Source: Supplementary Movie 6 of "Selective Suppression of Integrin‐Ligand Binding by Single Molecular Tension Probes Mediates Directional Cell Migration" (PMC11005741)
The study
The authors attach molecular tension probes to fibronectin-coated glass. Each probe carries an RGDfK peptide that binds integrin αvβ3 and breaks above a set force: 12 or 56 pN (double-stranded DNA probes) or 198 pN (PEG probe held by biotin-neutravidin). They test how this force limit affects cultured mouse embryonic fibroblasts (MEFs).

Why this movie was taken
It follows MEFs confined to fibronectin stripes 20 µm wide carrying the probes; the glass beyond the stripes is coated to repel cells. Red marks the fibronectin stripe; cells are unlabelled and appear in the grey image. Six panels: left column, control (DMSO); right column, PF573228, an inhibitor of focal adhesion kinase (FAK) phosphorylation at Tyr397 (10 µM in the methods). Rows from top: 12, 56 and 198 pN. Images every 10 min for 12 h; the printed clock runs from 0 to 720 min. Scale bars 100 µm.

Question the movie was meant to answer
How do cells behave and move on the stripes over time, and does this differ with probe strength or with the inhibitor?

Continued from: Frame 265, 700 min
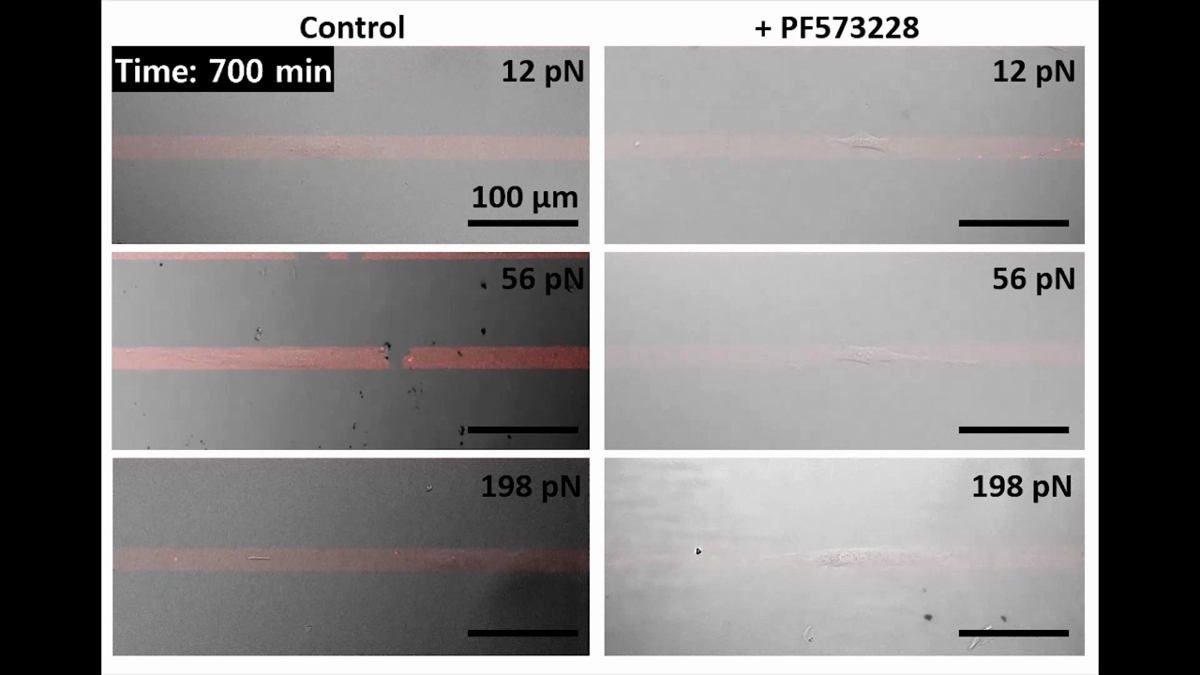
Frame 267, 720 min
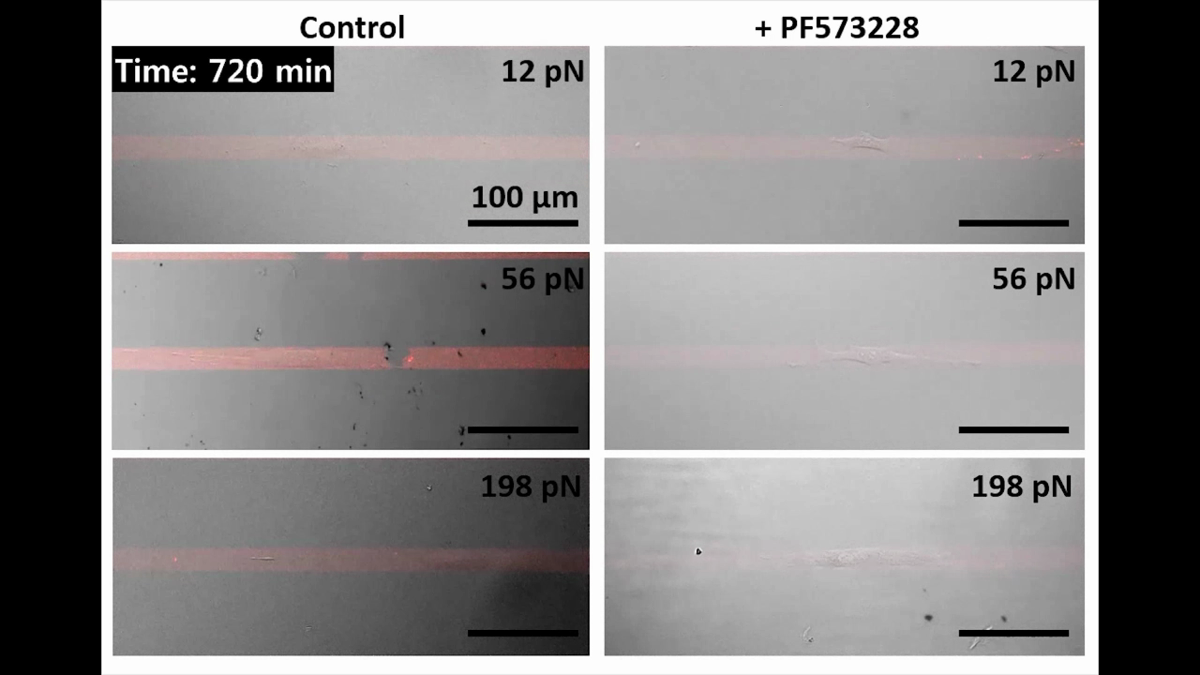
The 56 pN control fibroblast appears to bridge the break in its stripe. A thin, straight process now spans the roughly 12 µm of uncoated glass along one edge and meets the fibronectin on the far side, and a second, shorter one pokes out at the other corner. After several tips that failed over bare glass, one has probably found ligand beyond it, although nothing here shows that it bears load. Fine lengthwise strands trailing well behind the body are probably its tail.

The 198 pN control's body ends far along its track, and the detached segment moves by no more than about 3 µm. The 12 pN control shows a small ruffle just past one stripe edge, probably an unsupported protrusion. The inhibited 56 pN cell's long taper is still extended and the fine process at its opposite end is easy to see: two held ends stretch a body that stays put. The other inhibited cells hold position.

Over 12 h all three controls travelled, the 198 pN cell by more than 200 µm, the 12 pN cell by about 90 µm, and the 56 pN cell by about 75 µm from its furthest point back to near the break. Inhibited cells moved 25 µm or less. That suggests FAK signalling helps turn grip into movement, though from one cell per condition.

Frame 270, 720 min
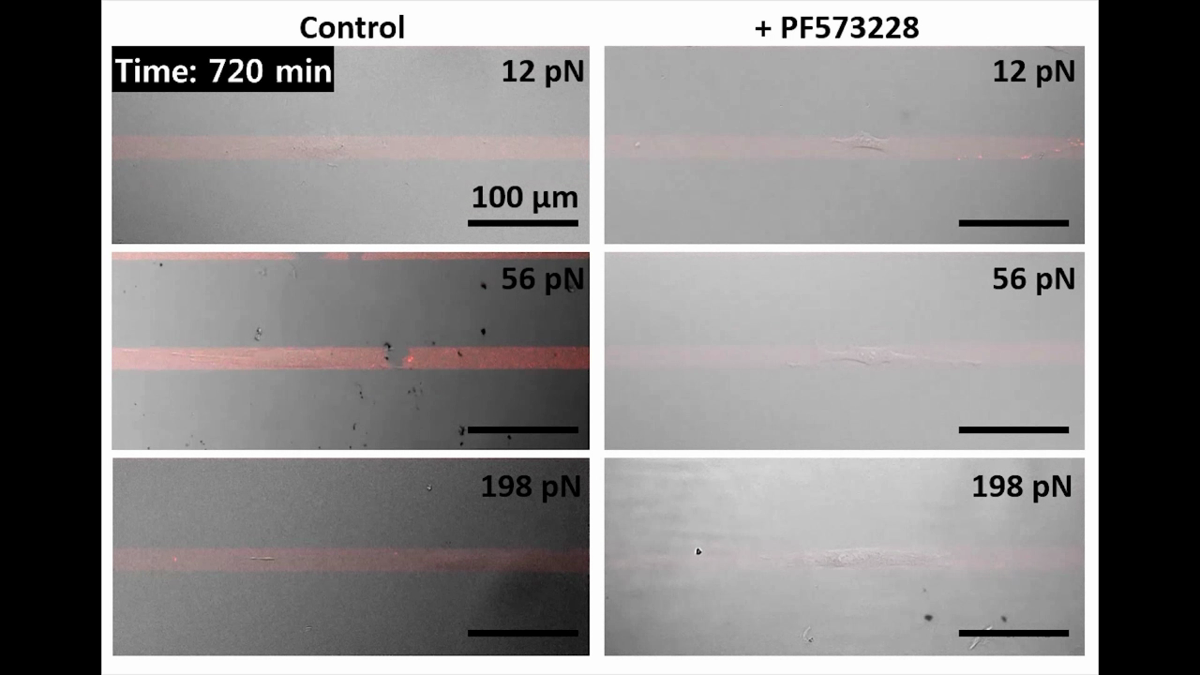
The fibroblasts show no new behaviour: the clock still reads 720 min and every readable outline and tip keeps its place, so this is the final time point held on screen. The stillness therefore says nothing about stalled adhesions, the strength of the 56 pN control's bridge across the break, or the fate of the 198 pN control's detached segment, and the slight softening of faint texture in the 12 pN control is no more than image noise.

The clearest contrast is at 198 pN, where the control travelled more than 200 µm and shed its tail while the inhibited cell spread around a fixed body. The 12 and 56 pN controls also outran their inhibited partners, by smaller margins. That fits FAK signalling promoting adhesion turnover and a lasting front, but with one cell in each condition, and a break in the 56 pN control's path, it remains a suggestion.

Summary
Each fibroblast grips its stripe through integrins, pushes its ends out with actin and pulls on its adhesions with actomyosin. The αvβ3 probes limit the force one bond can bear, and FAK probably promotes adhesion turnover. Rounded cells attached and began spreading in the first 30 min, then aligned with the stripe, with FAK inhibited too; the 198 pN control was already sending processes along the stripe edges at 30 min. It polarised by 230 min and its body then travelled to more than 200 µm from its start by 720 min. Its thin rear broke up into beads at about 360 min and left a separate segment. The 12 pN control moved about 90 µm at roughly 10 µm/h in the second half. The 56 pN control stayed bipolar for about 5 h, moved about 75 µm toward the stripe break, and sent tips into the gap from 660 min; at 720 min a thin process appears to span it. Inhibited cells on 56 and 198 pN stretched to about 170 µm around bodies that moved little, while the inhibited 12 pN cell reached only about 55 µm.

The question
Partly answered. Every control travelled further than its inhibited partner: about 210 against under 10 µm at 198 pN, 90 against 25 µm at 12 pN, and 75 µm (in one direction) against about 25 µm at 56 pN. Inhibited cells kept two opposed ends without a lasting front, much as FAK-depleted Rat2 fibroblasts form two protruding regions and no stable rear (PMC7463699). The 198 pN control was clearly fastest. The order of 12 and 56 pN is not settled, because the 56 pN cell met a break and each condition has one cell. In the study's other stripe movie (Movie 7), cell outlines shifted about 15, 20 and at least 65 µm for 12, 56 and 198 pN controls over 12 h, so the 12 pN cell here may be unusually mobile.

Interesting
1. With FAK inhibited, final length was about 55 µm on 12 pN but about 170 µm on 56 and 198 pN. In Movie 7 the inhibited cells reached about 100, 200 and 170 µm, the same pattern but less sharp. Elongation may depend on bond strength independently of FAK, with a change between 12 and 56 pN. Low to moderate confidence; measure many cells, with intermediate probes and FAK-null fibroblasts.

2. The 12 pN control spread and moved despite weak probes. α5β1 on the underlying fibronectin may carry the load, needing FAK to become movement. Low confidence; block α5β1, or present probes without fibronectin, and image probe rupture.

3. The 198 pN control seems to have pinched off its tail. The segment kept a length near 18 µm, moved forward about 60 µm between 430 and 620 min, lagged the body, then slid back about 25 µm while the body did not, and the gap showed no thread. Strong bonds may hold a rear until it tears, leaving a fragment that can still creep. The separation and reversal are fairly certain, the mechanism is not; label membrane, nucleus and paxillin, and sever or follow the gap at higher magnification.

4. The 56 pN control probed bare glass repeatedly from its front and finally spanned about 12 µm of it. A cell may cross ligand gaps by chance contact of a thin process. Moderate confidence that the spanning line is the cell's; test stripes with gaps of known width, with and without the inhibitor.

